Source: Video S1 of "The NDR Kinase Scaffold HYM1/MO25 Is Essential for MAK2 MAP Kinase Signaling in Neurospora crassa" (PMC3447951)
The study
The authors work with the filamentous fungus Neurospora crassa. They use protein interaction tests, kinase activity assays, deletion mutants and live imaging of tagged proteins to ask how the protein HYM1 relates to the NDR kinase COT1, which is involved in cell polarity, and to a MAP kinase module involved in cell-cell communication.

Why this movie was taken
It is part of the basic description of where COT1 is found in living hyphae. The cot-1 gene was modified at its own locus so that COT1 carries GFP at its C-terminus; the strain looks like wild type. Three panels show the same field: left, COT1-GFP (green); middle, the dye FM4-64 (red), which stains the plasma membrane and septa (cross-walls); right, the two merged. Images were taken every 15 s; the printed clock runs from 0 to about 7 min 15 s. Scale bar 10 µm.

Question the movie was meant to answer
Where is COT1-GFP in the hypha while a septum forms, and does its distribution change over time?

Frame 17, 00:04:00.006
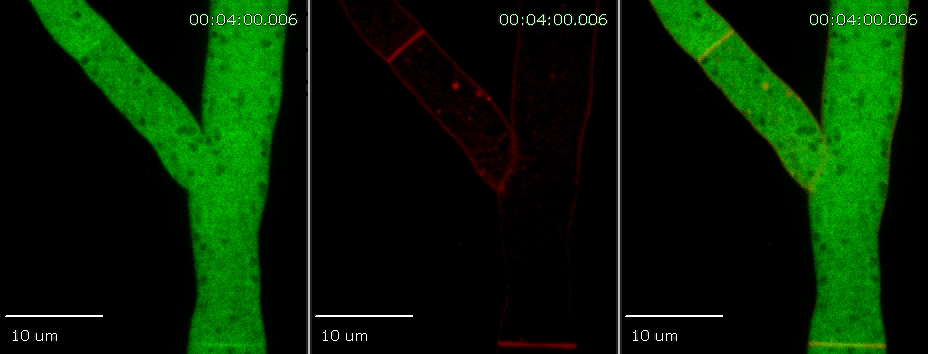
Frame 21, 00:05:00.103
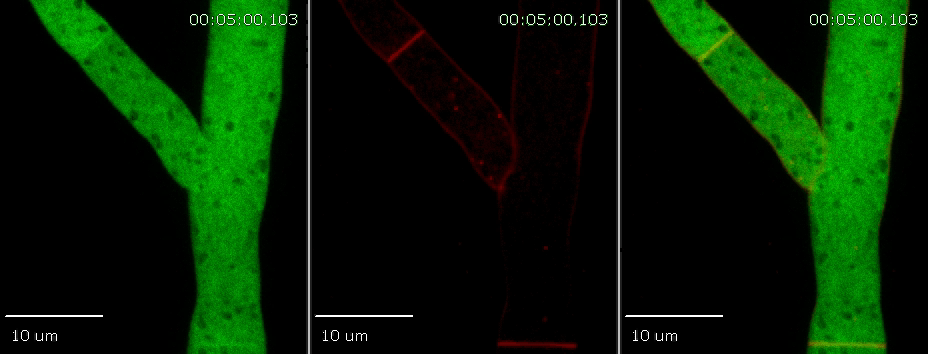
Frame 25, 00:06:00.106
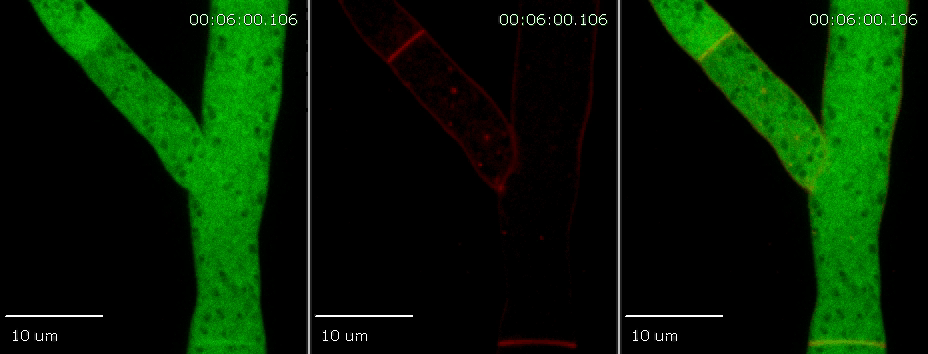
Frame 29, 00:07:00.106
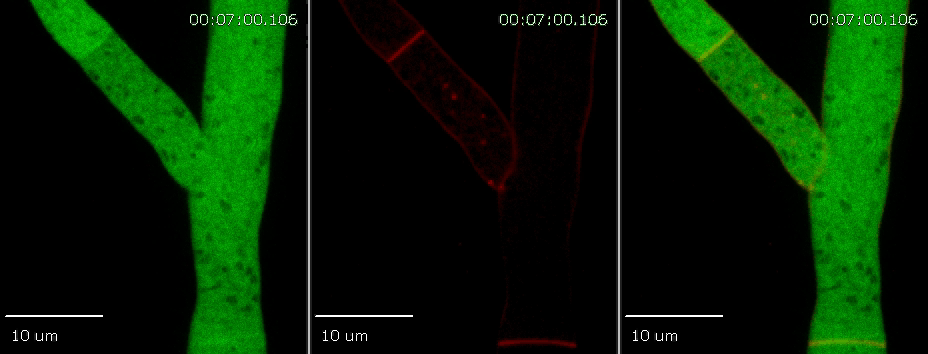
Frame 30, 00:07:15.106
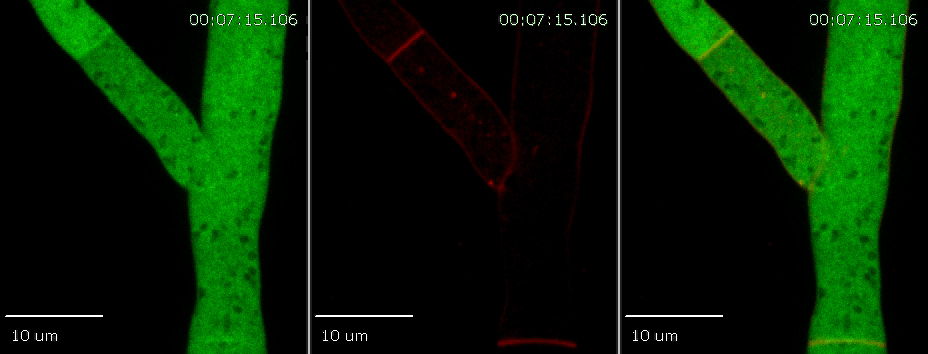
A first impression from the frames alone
A cytosolic COT1-GFP step appears across the arm's septum only after FM4-64 spans the hypha, then grows and persists. Seen: COT1-GFP is level across the septum site during ingrowth. After the membrane line becomes continuous (about 2:30), the branch-base side dims and the side beyond the septum becomes brighter, with a sharp border at the septum that lasts to 7:15. Hyphal width does not change. Established: Neurospora septa normally keep a pore that lets cytoplasm through. Inference: this pore is plugged, very narrow or without flow within about a minute of closure. Repeated scanning may have acted as an accidental photobleaching test: the short segment lies wholly in the field and cannot be refilled, while the far compartment recovers from unbleached cytoplasm outside the field once uncoupled. That single cause could explain both the loss and the gain, which the earlier notes treated as evidence against bleaching alone. Real dilution, COT1 turnover or one-way transport remain possible.

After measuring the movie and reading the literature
Two sides of a new cross-wall drift apart
At one newly closing cross-wall in a fungal side branch, a tagged protein that had been level on both sides dimmed on one side and about two minutes later brightened on the other; three other new walls followed for at least two minutes in related movies did not do this, and neither the cause nor a plugged pore was tested.

At one septum in one side arm, COT1-GFP is level before closure (far/near 1.00 +/- 0.02, frames 2-10) and clearly unequal afterwards (1.35 +/- 0.04, frames 23-30). The border is under a micron wide and lies on the FM4-64 line; control sites do not change. The observation is sound, for this one septum.

It does not extend further. Of four septa that form in the other movies, three can be followed for at least two minutes after closure, and none makes a step: MAK2 1.00, MEK2 0.94, NRC1 0.98, where COT1 has 1.27 at the same age. The HYM1 septum is followed for only 74 s and is inconclusive. These are other proteins; there is no second COT1 septum to test.

The timing differs from the first reader's account. The branch-base side dims from frames 11-13, during the last part of ingrowth. The far side rises only about frames 18-20. The lag is 7.6 frames (95% 5.7-9.9), or 85-150 s. Transport from one side to the other, or one event causing both changes, is therefore unlikely.

By inference, exchange across this septum became slow. The near loss is strongest beside the septum and weakest toward the branch base, as in a dead end that loses fluorescence and is refilled from the main hypha. A model of this matches if 1.6% is lost per frame and diffusion is as slow as 0.5 um2/s; with faster diffusion the predicted loss is too small. The bleaching rate was not measured on its own here, the main hypha barely fades, and NRC1 and MAK2 fade without forming a step.

The far gain is the weakest point. It ends about 11% above any earlier arm value, so bleaching explains it only if the arm was exposed before the movie began. The Methods describe a camera-based microscope without naming a scanning laser or the illuminated area. Brighter inflow or a change of height or focus in that compartment remain open. Organelles gather at the septum, but clear cytosol dims as much.

The paper reports COT1 at septa and pores, not this step. In A. oryzae, protein exchange through existing pores is cut by cold without wounding; Neurospora pores are thought to stay clear. What would be new is loss of exchange at the moment of closure. That is a lead from a single septum: a plug is not shown, the cause is untested, and photoactivatable GFP at several new septa would settle it.

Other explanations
1. Bleaching with a sealed pore as the one cause of both sides (first reader): about 0.12. For: near loss. Against: far overshoot, the 85-150 s lag, and 0 of 3 steps elsewhere despite fading in two.
2. Active or one-way transport across the septum: about 0.03. For: opposite changes strongest near the septum. Against: no far gain while near is already down 6-9% (frames 12-14).
3. Organelle crowding on the near side that excludes cytosol: about 0.15 as a major part. For: dark area near the septum rises from 0.4-1.5% to about 10% at frames 12-25, fine texture from 0.044 to 0.079. Against: clear cytosol (90th percentile) falls just as much, 155 to 131; texture and dark area ease at 26-30 while signal keeps falling; FM4-64 background rises mainly in the mid arm, where GFP falls less.
4. Focus, tilt or height change: about 0.15. For: single plane, far gain without any known source; unequal z movement of two compartments is possible. Against: sub-micron border, constant in-plane widths, stable septum.
5. Real COT1 loss on one side or synthesis on the other: about 0.05. A 12% rise in about two minutes is fast; no test.

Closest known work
Nearest opened: PMC10023807 (passages): in A. oryzae, photoconverted Dendra2 passes apical septa normally and much less at 4 C. Same: cytosolic protein exchange through septal pores can be cut without wounding. Differs: existing septa, stress, another fungus, a direct exchange test. Left as new: only a possible loss of exchange while a septum is just closing, at one Neurospora septum, without a direct test.
PMC5656841 (opened, passages): in Zymoseptoria, ATP keeps Woronin bodies from sealing pores in unwounded cells; differs: ATP depletion, existing septa.
PMC2695808 (opened; abstract and introduction seen): Schizophyllum septa open or close with environment, by laser dissection; basidiomycete.
PMC2690989, PMC2694278 (opened, passages): Neurospora Woronin bodies sit at the cortex and pores are thought to stay clear for streaming; speaks against early plugging.
PMC4011870, PMC3998894 (opened, passages): Neurospora septum formation; COT-1 ring 0:39 after constriction starts; no compartment step in the passages read.
PMC5519613 (opened, only references seen in passages; abstract): A. niger compartments. PMC6972715 (abstract only): A. oryzae hyphal differences kept by pore closure. Lai 2012 (PNAS), on connectivity through fungal channels, seen only as a citation.

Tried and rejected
Drift, in-plane width and saturation: do not explain it. A global display change is rejected because the main hypha and the two sides move differently. Null sites: no step. Organelle crowding by dark fraction, texture and 90th percentile: present, not sufficient. Exchange from near to far: rejected as main cause by the lag. Closed branch base: FM4-64 outlines the base from frame 1 and GFP shows only a small notch there; a narrow base is possible. Bleach-and-refill modelled with three loss rates and four diffusion values: fits only at 1.6% per frame and D near 0.5 um2/s. Steady-profile fit: length 26 um, needing about 1% loss per frame at D = 0.5 but 4-10% at D = 2-5; a straight line fits the gradient slightly better (rms 0.023 against 0.027). Time-aligned step test in the other movies: 0 of 3. Septa already (nearly) complete elsewhere: HYM1 has a steady 1.07-1.17 ratio from its first frame, MAK2 1.00-1.10 beside a vacuole, MEK2 about 1.00; none grows like this one.

